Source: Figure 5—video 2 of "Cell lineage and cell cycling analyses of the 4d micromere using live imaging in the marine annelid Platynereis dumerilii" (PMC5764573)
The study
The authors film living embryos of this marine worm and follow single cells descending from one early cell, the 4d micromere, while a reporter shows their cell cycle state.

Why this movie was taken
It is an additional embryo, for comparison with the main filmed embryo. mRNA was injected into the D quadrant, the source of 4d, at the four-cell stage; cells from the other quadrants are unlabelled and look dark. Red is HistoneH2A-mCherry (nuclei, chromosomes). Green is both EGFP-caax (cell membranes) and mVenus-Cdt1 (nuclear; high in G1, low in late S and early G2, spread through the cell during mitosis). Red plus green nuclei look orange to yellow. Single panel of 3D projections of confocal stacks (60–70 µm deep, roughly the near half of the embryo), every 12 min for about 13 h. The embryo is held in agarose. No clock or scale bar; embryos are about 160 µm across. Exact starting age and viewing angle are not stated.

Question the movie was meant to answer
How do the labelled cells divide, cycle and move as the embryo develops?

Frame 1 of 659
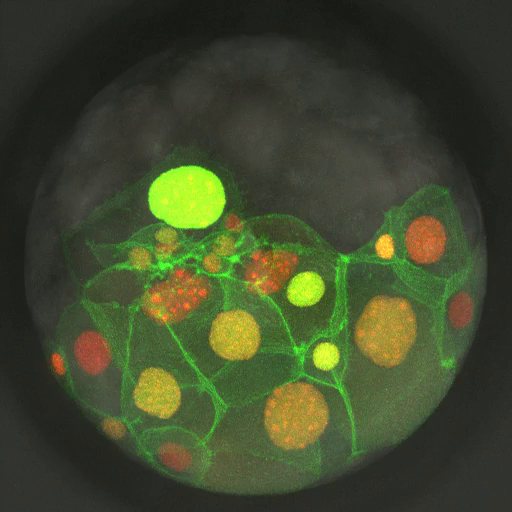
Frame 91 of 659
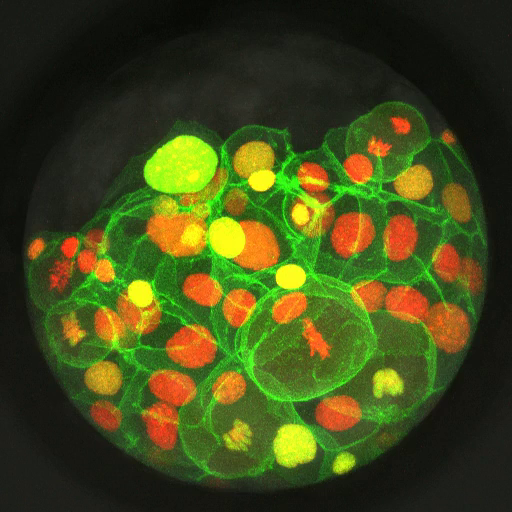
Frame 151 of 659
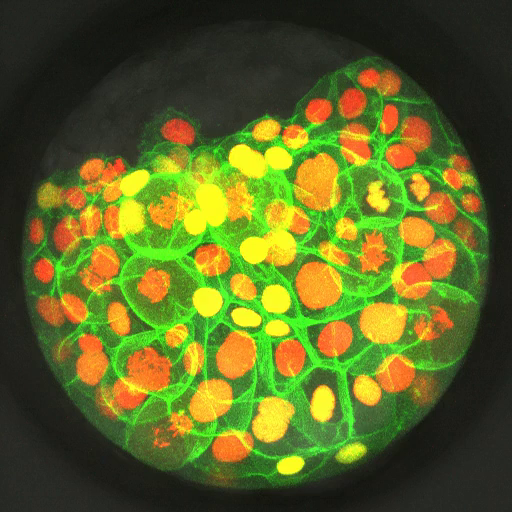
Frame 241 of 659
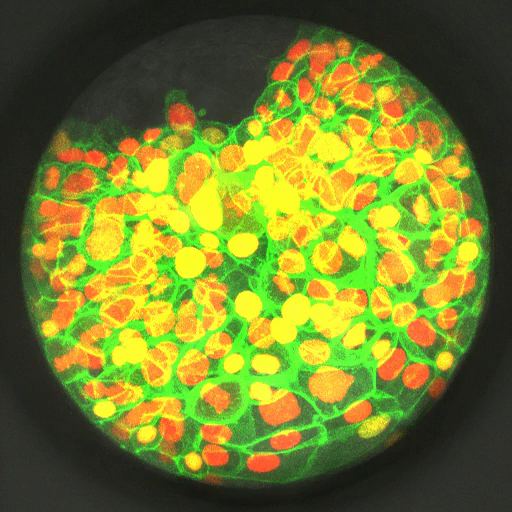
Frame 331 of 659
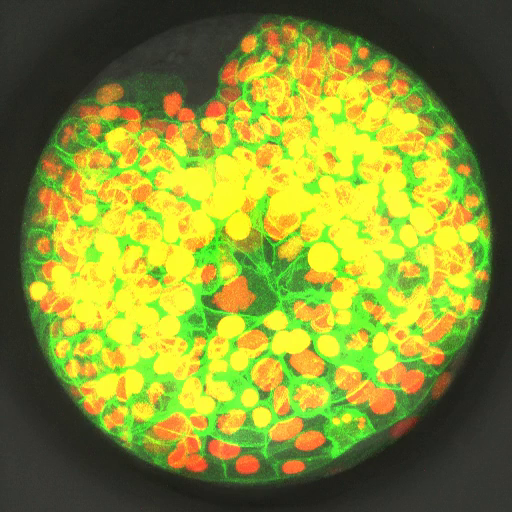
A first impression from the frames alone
Presumed germ cells stay dim in both reporters for hours while neighbours brighten. Seen: several small nuclei here start weak in both histone and Cdt1. A few similar dull nuclei are still visible at the margin around frames 186-279, when nearby nuclei of similar or larger size are near saturation. No mitotic figure is evident in them. Known: primordial germ cells in this worm are described as mitotically quiet, and sea urchin germ cells pass through a phase of low translation. Guess: these cells may translate the injected mRNA poorly or degrade it, so the dimness would be a quiescence signature beyond the cell cycle. Alternatives are depth attenuation, a small cytoplasmic share at birth, or different cells occupying the same place.

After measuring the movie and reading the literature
Presumed germ cells look dull among bright neighbours
In this worm embryo, small nuclei thought to be future germ cells stay duller in the injected colour reporters than most other nuclei; only some of those tracked failed to brighten, the source paper already shows the dullness, and its cause was not tested.

First, what was not tested. Raw stacks were not available, so no depth correction was possible. No Vasa stain, mRNA measurement or protein-synthesis measurement exists for these cells here. The cause of the dimness is therefore open.

What is seen: at frame 1 four small olive nuclei lie between the mesoteloblasts and the 4D macromere, where the paper marks pPGCs in Sample A. I followed six tracks, from probably four cells, with gaps. In 4 of 6 there is no net rise: red 147 to 124, 149 to 129, 184 to 165 and 148 to 142. In 2 of 6 there is a rise: one from 152 to 222, then 198; another from 172 to 184, with green 143 to 196. So 'no rise' is not general. Dimness is firmer: at frames 171-231 the cleanest nucleus ranks below about 96-98% of red peaks in the projection. I saw no mitosis in them.

'Neighbours brighten' is also weaker than it looks. The embryo-wide median red peak saturates, but the adjacent 4D-daughter nucleus is brighter without rising (227 to 212), and a Sample B margin nucleus is flat as well.

Nor are these cells particularly poor in Cdt1: in Sample A their mVenus is non-cycling, rises mildly, then falls, near mesoblast levels. Histone is the larger shortfall: three arrowed pPGCs at 24 hpf are green with almost no red.

My favoured, inferred reading is a small arrested cell with little injected mRNA and, without S phase, little new histone. Arrested paratroch nuclei can look similar. Against it, 2 of 2 arrested prototroch nuclei gain histone (100 to 170, 138 to 250), in an embryo injected at one cell and unmatched for cell size. That keeps a translation or mRNA-loss effect possible; the rising tracks and both rising Sample B candidates count against an early stop.

Repetition: dull in 2 of 3 embryos, one by eye. Sample B does not support it, though identity there is uncertain.

The nearest paper I opened is the source itself. It shows the dull cells, says their signal becomes weak in projections, and plots Cdt1. It does not comment, in the passages read, on low histone signal. Fig 7's supplements were not opened. The observation is mostly ordinary for arrested pPGCs. A fair test would be nascent-protein labelling plus FISH for the injected mRNA, against size-matched arrested somatic cells at equal depth.

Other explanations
1. Low translation or faster loss of injected mRNA in pPGCs (about 0.15). For: several tracks level off or fall; 2 of 2 prototroch nuclei rise; both reporters weak in the four arrowed pPGCs at 48 hpf. Against: tracks A and D and both Sample B candidates rise; Sample A's pPGC Cdt1 rises about 27 to 43 units before falling to about 25 (read by eye from Fig 7B). No measurement of mRNA or translation.
2. Depth or scattering as the main cause (about 0.15). For: the paper says pPGCs later move inside and become hard to see in projections. Against: it puts them on the surface for about the first 5 h in Sample A (same timing assumed here); nearby margin nuclei are brighter; contrast also seen in the images of Fig 2E-F. Not corrected for in this movie.
3. Different cells occupying the place (about 0.15). Tracks A-D and E-F are not all linked. Against: continuously traced Sample A pPGCs occupy the same place and look dull.
4. Display scaling and saturation exaggerate the contrast; they cannot create the unsaturated 120-200 values. It cannot be excluded that they hide a similar plateau in bright neighbours.

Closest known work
Nearest opened: PMC5764573 (source). Same cells and reporters; shows dull pPGCs, plots non-cycling Cdt1 in Sample A, reads it as G0/G1 arrest. Left as new: only the uncommented low histone signal and my per-nucleus display values for Sample C, which are mixed (4 of 6). PMC3348064 (Rebscher 2012) not opened, seen as a search opening only: Platynereis PGCs take up EdU only at 6-8 hpf. Sea urchin PGC translational quiescence is recalled from memory; searches 28, 31 and 39 did not return that paper, so it is a lead, not a test. Search 32 found no spiralian report.

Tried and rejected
Repeated frames: one frame used per time point. Global dimming: total signal rises instead. Sample A next-day stack: viewed coarsely, pPGCs not found, not used. Rim nucleus as arrested control: lineage not confirmed, edge of embryo, dips then near-saturates. Sample B non-germline margin nucleus is also flat (213 to 214 red, frames 141-251), so lack of rise is not special to pPGCs. One prototroch value (PtR, frame 541, 143/162) and one Sample B value (margin nucleus, frame 131, 95/85) are probably misplaced spots. No second observer; spots hand-placed.

